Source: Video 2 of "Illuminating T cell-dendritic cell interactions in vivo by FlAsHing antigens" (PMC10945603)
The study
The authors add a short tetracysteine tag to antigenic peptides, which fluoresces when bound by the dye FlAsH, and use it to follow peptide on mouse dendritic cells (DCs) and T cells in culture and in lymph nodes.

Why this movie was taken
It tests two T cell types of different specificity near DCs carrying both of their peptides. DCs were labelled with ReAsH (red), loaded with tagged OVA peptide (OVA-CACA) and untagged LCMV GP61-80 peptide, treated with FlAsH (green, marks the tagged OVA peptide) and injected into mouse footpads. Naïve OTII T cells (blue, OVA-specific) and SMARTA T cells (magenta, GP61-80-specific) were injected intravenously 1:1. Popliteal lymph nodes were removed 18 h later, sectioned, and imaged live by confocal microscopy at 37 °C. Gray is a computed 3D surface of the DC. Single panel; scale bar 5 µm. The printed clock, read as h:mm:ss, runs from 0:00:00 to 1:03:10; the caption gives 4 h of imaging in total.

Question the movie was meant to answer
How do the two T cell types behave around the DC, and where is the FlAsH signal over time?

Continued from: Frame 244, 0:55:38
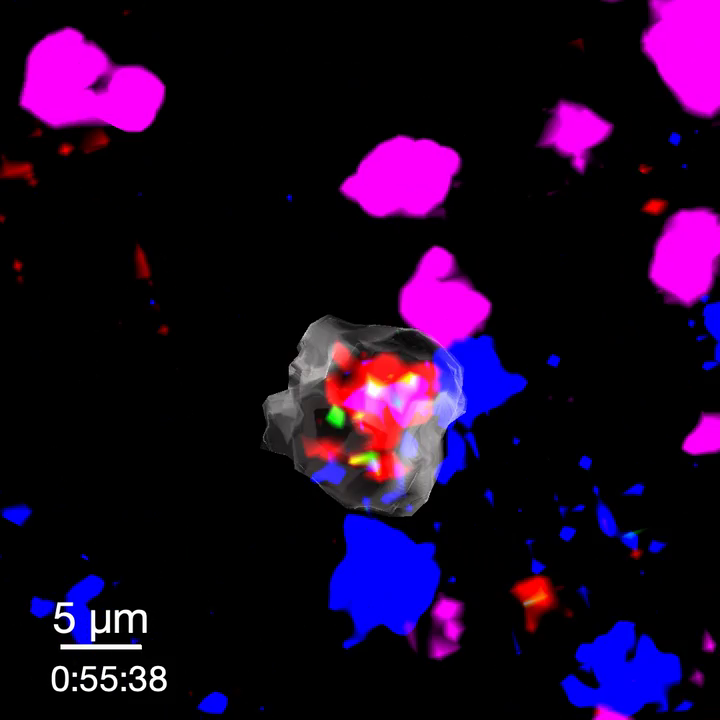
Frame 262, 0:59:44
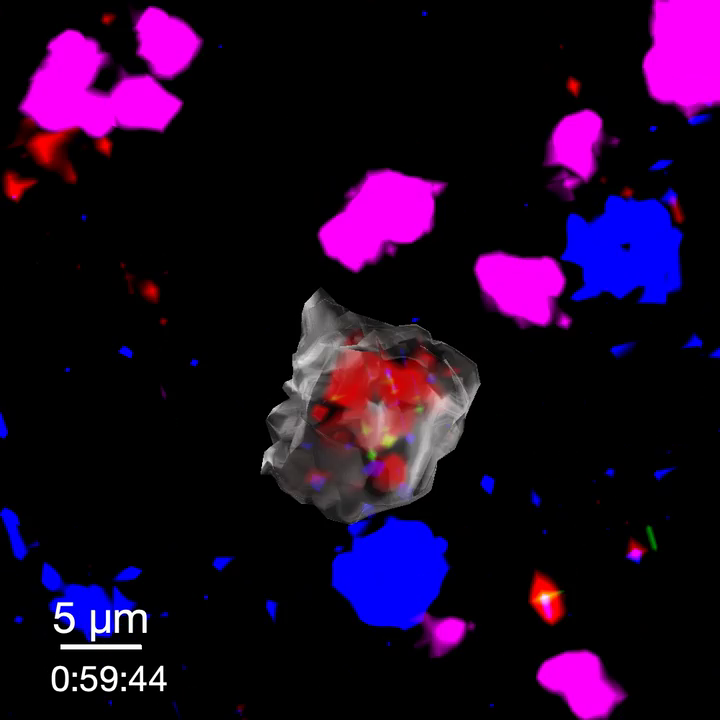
Both T cells leave the DC's shoulder, so their meeting there was brief scanning rather than arrest. The second OTII cell overlaps or touches the DC through 0:57:00. By 0:57:41 it stretches away, and by 0:59:44 it has travelled roughly 10 µm, near 4 µm/min, which rules out the stable, broader contact I had suggested. The SMARTA cell also detaches and moves about 5 µm the same way, staying close behind. The two may be interacting or sharing a migration path.

FlAsH coincides with OTII signal inside the DC outline at 0:57:00, but the departing cell carries no clear FlAsH, so even this close contact shows no detectable peptide capture. The first OTII cell stays at or near the tip, with only small OTII pieces bridging a narrow gap by 0:59:44.

Another SMARTA body joins a distant cluster beside ReAsH-bearing material. This is probably the second DC suggested earlier: its surface is reconstructed at 0:56:19 in this interval, as it was now and then before. Dimmer FlAsH inside the DC at 0:59:44 coincides with a more opaque surface, so peptide loss cannot be inferred.

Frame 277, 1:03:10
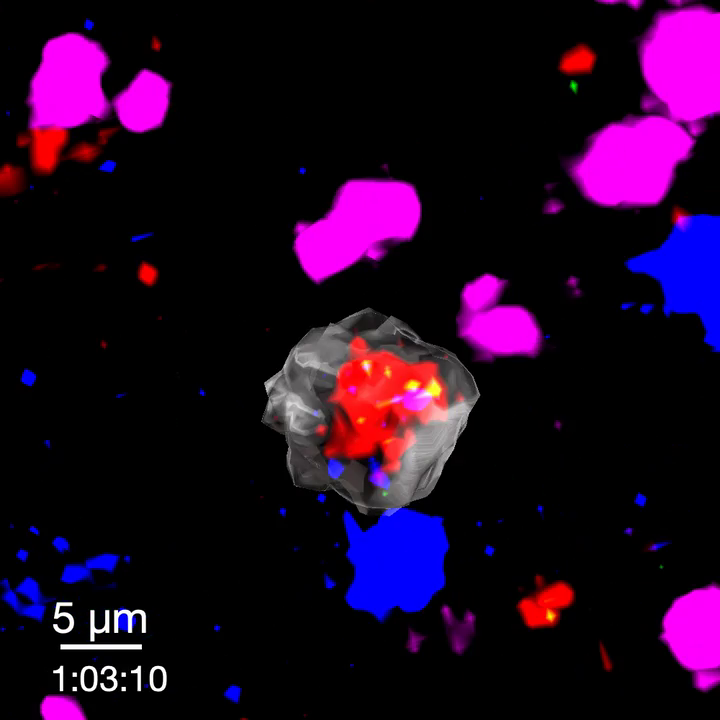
The two clones that left the DC's shoulder now part. The OTII cell slows to roughly 1 µm/min and is only cut by the field edge, still partly in view, while the SMARTA cell stops following, bends into a crescent, and by 1:03:10 has shifted back to within roughly 1 µm of the DC. This argues against the stable T-cell pairing I raised; it may be returning to the DC. The OTII cell is overlapped by another incoming SMARTA cell at 1:00:25–1:01:48, which then moves off it, a passing encounter.

The first OTII cell closes its narrow gap by 1:00:25 and stays at the DC's tip, ending with pointed protrusions. Its contact has now lasted about 56 min, small and often reopened; the SMARTA cluster held for at least 50 min with an unseen start, so the two are similar in length. FlAsH spots appear near the DC's OTII-facing end at 1:01:06–1:02:29 but are nearly gone by 1:03:10, as in earlier flickers. Most FlAsH remains with ReAsH elsewhere and the OTII body stays without clear label. Transfer is therefore not shown.

SMARTA cells linger beside the distant ReAsH-bearing material, whose surface is reconstructed again at 1:00:25, supporting a second DC.

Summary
A peptide-loaded DC in a lymph node lets CD4 T cells of two specificities scan its surface, and antigen recognition normally prolongs their stay. At 0:00:00 a SMARTA mass already lay broadly on this DC, and an OTII cell was close to the opposite side. That OTII cell reached the DC's tip by 0:06:52, so the DC engaged both clones at once. The SMARTA cluster, probably about four cells, stretched, recoiled and then broke apart from 0:42:35. Its last attached cell touched on and off until 0:50:09, was about a micron away by 0:50:50, returned by about 0:54:57 and left again by 0:59:44. The OTII cell stayed at the tip, despite repeated gaps of up to about a micron, through 1:03:10. Other OTII cells visited briefly, one crawling along the DC's flank from 0:51:31 to 0:57:00. FlAsH stayed mostly with ReAsH inside the DC, so most of the tagged peptide probably remained there, perhaps in endosomes.

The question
The movie answers this partly. It shows clearly that one DC can hold both clones, at opposite sides from 0:06:52 to about 0:42 and at one shoulder at 0:54:57–0:55:38. SMARTA contact was broad but ended (0:21:59, 0:51:31), while one OTII contact was narrow and still present at the end (0:35:44, 1:03:10). FlAsH lay mainly inside the DC in all these frames, and its flickers toward the OTII side (0:46:01) did not last. No OTII or SMARTA cell body left with clear FlAsH, so antigen-specific transfer is not shown. In the paper's two-photon movie of OTII cells with OVA-CACA-loaded DCs, most OTII cells do carry FlAsH speckles, so their near absence here is notable, although the imaging and display differ. Overlap in depth, the changing opacity of the rendered surface and possible dim label mean that transfer is not excluded. The printed clock covers only 63 minutes, so later events are untested.

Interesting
1. The broad and the narrow contact lasted similarly long: about 56 min with gaps for OTII, still going at the end, and at least 50 min for the SMARTA cluster, whose start was missed. The broad interface belonged to several cells, so area per cell cannot be compared. Both exceed the 20 min used elsewhere to call an OTII–DC conjugate stable (PMC6682365), though the OTII contact repeatedly opened. Confidence that the clones differ is low with one DC. Calcium reporters, many DCs and DCs lacking one peptide would test this.

2. SMARTA cells stayed joined through thin necks that stretched and re-thickened (0:30:14–0:32:59) before separating. This may be T cell–T cell adhesion holding activated cells together, perhaps LFA-1/ICAM-1, which clusters activated CD8 T cells in tumours (PMC6143661). Confidence is moderate for the attachment and low for the mechanism. Differently labelled SMARTA cells and LFA-1 blockade would test it.

3. OTII cells repeatedly visited small ReAsH- and FlAsH-bearing material away from the DC and left its FlAsH behind (0:21:59, 0:41:13). It may be a DC fragment or process that still presents antigen. Confidence is moderate for the visits and low for presentation. A membrane label, MHC class II staining and calcium imaging during visits would test it.

